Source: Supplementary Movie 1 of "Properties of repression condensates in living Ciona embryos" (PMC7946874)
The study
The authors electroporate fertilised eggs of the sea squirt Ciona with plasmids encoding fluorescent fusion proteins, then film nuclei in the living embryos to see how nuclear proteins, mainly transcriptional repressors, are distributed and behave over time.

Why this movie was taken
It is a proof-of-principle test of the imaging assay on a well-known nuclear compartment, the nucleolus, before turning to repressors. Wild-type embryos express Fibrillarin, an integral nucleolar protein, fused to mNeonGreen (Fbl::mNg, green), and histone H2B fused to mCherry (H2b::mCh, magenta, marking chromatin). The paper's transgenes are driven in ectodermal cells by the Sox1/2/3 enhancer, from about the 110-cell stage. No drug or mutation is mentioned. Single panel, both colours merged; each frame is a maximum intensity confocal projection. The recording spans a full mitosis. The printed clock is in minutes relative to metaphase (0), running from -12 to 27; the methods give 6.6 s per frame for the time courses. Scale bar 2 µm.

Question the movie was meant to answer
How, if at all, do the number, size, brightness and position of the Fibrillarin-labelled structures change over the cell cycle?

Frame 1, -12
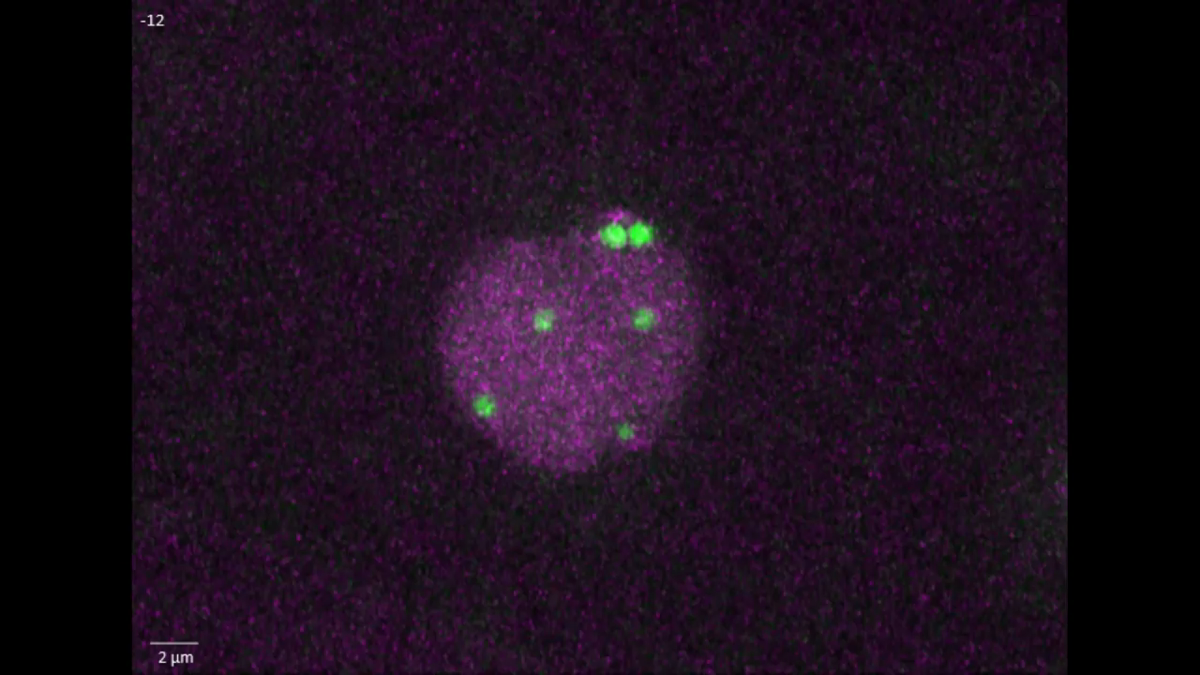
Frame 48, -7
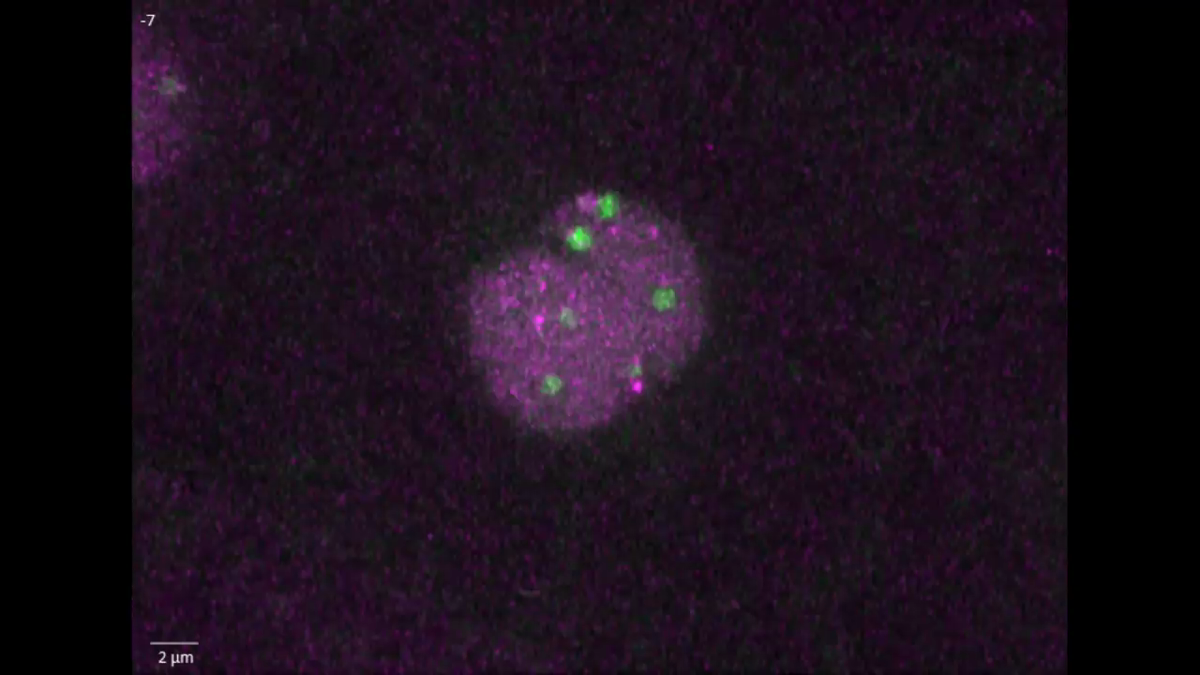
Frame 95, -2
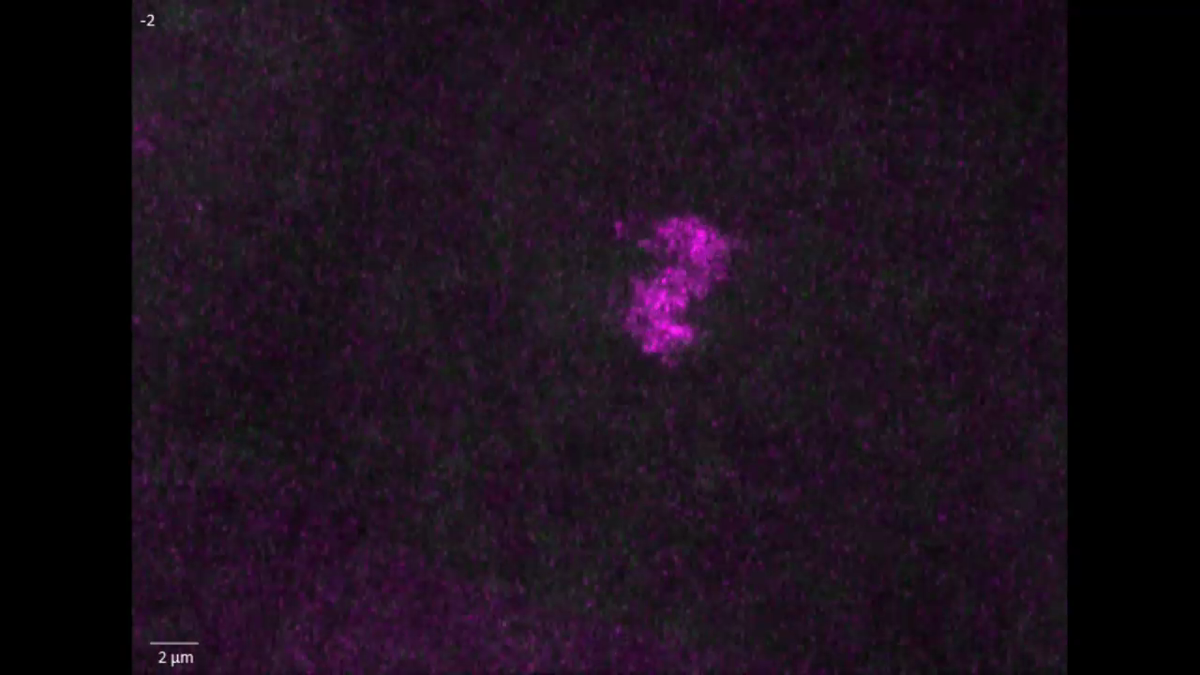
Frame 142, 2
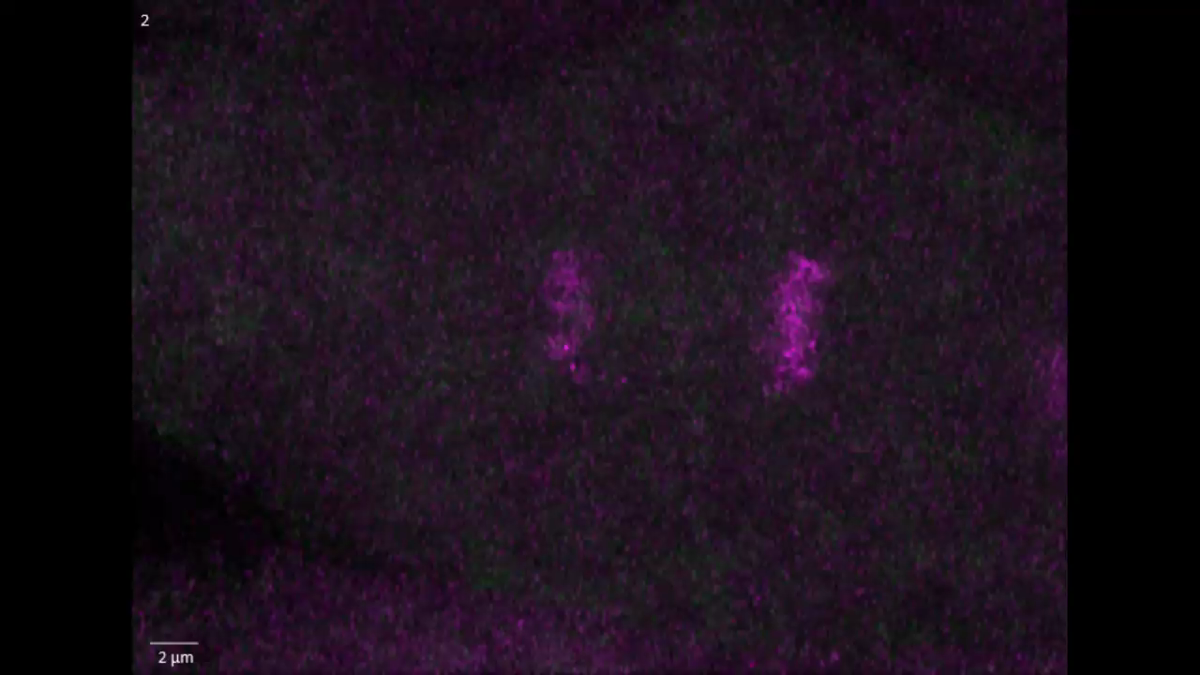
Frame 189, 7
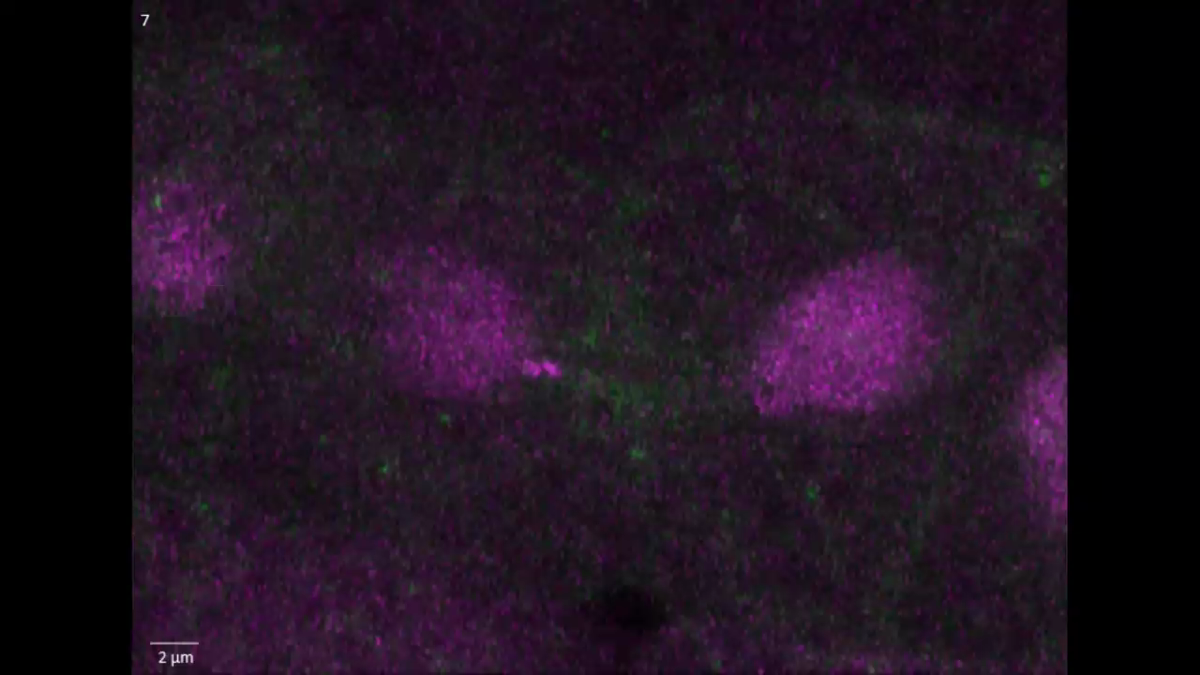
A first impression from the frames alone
A dense H2B cap beside the dominant nucleolar pair returns late in the next interphase. Frames: a compact bright H2B patch adjoins the mother's two large edge nucleoli at -12 to -7. A similar patch appears at the edge of the sister nucleus directly beyond its leading pair from about 22, clearest at 26-27, and still touches that pole after the pair fuses. It was not evident when the pair first formed at 14-16. Inference: the same locus, perhaps silent rDNA or pericentromeric heterochromatin flanking a strong rDNA array, may compact only after the nucleolus has grown. In other animals nucleoli are often bordered by heterochromatin. The notes had judged this link weakened, because the cap was lost beside the other daughter's first focus.

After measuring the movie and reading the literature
Dense chromatin patch near nucleoli, faint after division
In one sea squirt embryo nucleus a dense chromatin patch sits on the nuclear edge against its two brightest nucleoli for about five minutes before division; after division one of its two daughters shows only a faint, late patch near its merged nucleolus, too weak and too intermittent to show that the same structure has returned.

Three needed tests cannot be run here: whether the mother's and daughter's patches are the same locus, whether they lie at the nucleoli's depth, and whether other Fibrillarin-labelled embryos show them. What follows counts one mother, two daughters and one movie.

The reader saw a dense H2B patch beside the mother's bright nucleolar pair and thought it returned late in one daughter. The first half is right; the second is weak.

In the mother (1 of 1), a compact H2B body sits on the nuclear edge against the two brightest nucleoli. It was the strongest rim focus in 35 of the first 50 frames and reached 1.85 times the nucleoplasm, its centre 0.42 µm from a nucleolar edge. It stays with the pair as the nucleus turns and indents. Bleed of 2-3% cannot make it. It fades around frames 55-61, as the nucleoli dissolve. Against a general rule, two other nucleolar directions never held the strongest focus (0 of 50 each), and 16% of same-depth rim positions are as close to a nucleolus as the cap is.

In the later-starting daughter, the pole beyond its leading nucleoli holds the strongest rim focus in 1 of 55 frames from 300 to 354. A patch flashes at frame 322 but does not last. From 355 to 371 a compact patch is the strongest focus in 12 of 17 frames, though only 1.11 times the nucleoplasm and slightly clipped by saturation. It lies 0.74 µm beyond the nucleolar edge, so it does not touch it. Its rim mean (0.25) matches its sister's two maxima (0.26, 0.25), and the sister has no compact cap. Hes.a daughters, which carry no nucleolar label, reach 0.46-0.53 over a shorter window.

In 3 of 3 nuclei the rim maximum, in epochs chosen after looking, falls within about 15° of the brightest nucleolus. That leaves room for a mild enrichment near large nucleoli, but the nuclei are related and nucleolar pixels were not masked.

H2B cannot be traced as a separate body through metaphase. The cell also makes other compact H2B bodies: two trail between the daughters, and one stays beside the left nucleus at a different pole. Heterochromatin, lagging chromatin and an edge tip all remain possible.

The source passages and figures examined report nucleolar number, intensity and fusion, not this patch. In Drosophila, heterochromatin and nucleoli form apart after mitosis and associate later. Ciona rDNA lies on three chromosome short arms. If real, this would be a Ciona case of known behaviour. HP1 or H3K9me3 with rDNA FISH in full stacks would decide it.

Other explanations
(1) Perinucleolar or rDNA-flanking heterochromatin that recondenses once the nucleolus has grown (about 20%). FOR: the rim maximum lies within about 15° of the brightest nucleolus in 3 of 3 nuclei (mother 1-50, left 355-371, right 322-371). Each match is roughly one in ten by chance, but the nuclei are related, epochs were chosen after looking, and nucleolar pixels were not masked in this scan. Ciona rDNA lies on the short arms of chromosomes 4, 5 and 6. AGAINST: no association in the left daughter at 322-341 (percentile 0.33; 0.90 is the highest attainable) or 342-354 (0.69); edge gap 0.74 µm; the sister's rise is diffuse; the pole focus was closer to a nucleolus at 300-321 (0.93 µm) when no cap was seen than at 355-371 (1.57 µm); no HP1, H3K9me3 or DNA label.

(2) A lagging-chromatin or plasmid body from the previous division (about 10%). FOR: compact H2B bodies trail between the daughters from about frame 154-157 and one stays by the left nucleus for most of the movie. AGAINST: the daughter's late patch is at a different pole from that body. Untested for the mother: its previous division was not filmed.

(3) Projection, edge fold or nuclear tip (about 5% alone; may contribute). The mother's cap sits beside a notch, the late patch on a slight tip; maximum projections give no depth.

(4) Green bleed or repeated frames: rejected.

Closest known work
Nearest opened: PMC10571612, Drosophila embryos, live HP1a and Fibrillarin. Heterochromatin and nucleolar foci form separately after each mitosis, grow, and associate later in interphase, with heterochromatin first extended along the nuclear edge and only part of it, at the rDNA locus, touching the nucleolus. Same: the proposed late association at the nuclear edge. Differs: HP1a label, manipulations, no Ciona. Left as new: only an unlabelled H2B patch in one Ciona mother nucleus and a faint one in one daughter.
PMC12717012 (not opened; abstract opening): appears to be the published version.
PMC6836712 (opened): Ciona rDNA on short arms of chromosomes 4, 5 and 6, size polymorphic; the passages read do not image nucleoli.
PMC8578659 (not opened): perinucleolar heterochromatin in mouse ES cells.
PMC7946874 (source, opened): no mention found.
Two searches for Ciona nucleolus and rDNA FISH returned no live-imaging report of a chromatin cap.

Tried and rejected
Bleed-through (about 2% in the left daughter's interior nucleoli from frame 280 on). Duplicate or spliced frames. A continuous cap from frame 322: rejected by focus ranks and zooms. Tracing the mother's cap through metaphase into a daughter or the trailing bodies: not possible. The mother's second focus as a clean nucleolar neighbour: median measured distance 2.9 µm, worse than 69% of rim positions, partly because the faint nucleolus often falls below detection, so this rests on images. Closeness of the mother's cap to a nucleolus is itself modest against the rim: 16% of same-depth rim positions are as close. A first focus count without persistence was dominated by speckle. One script failed on frames without nucleoli and the first right-nucleus track failed on its seed; both were rerun.

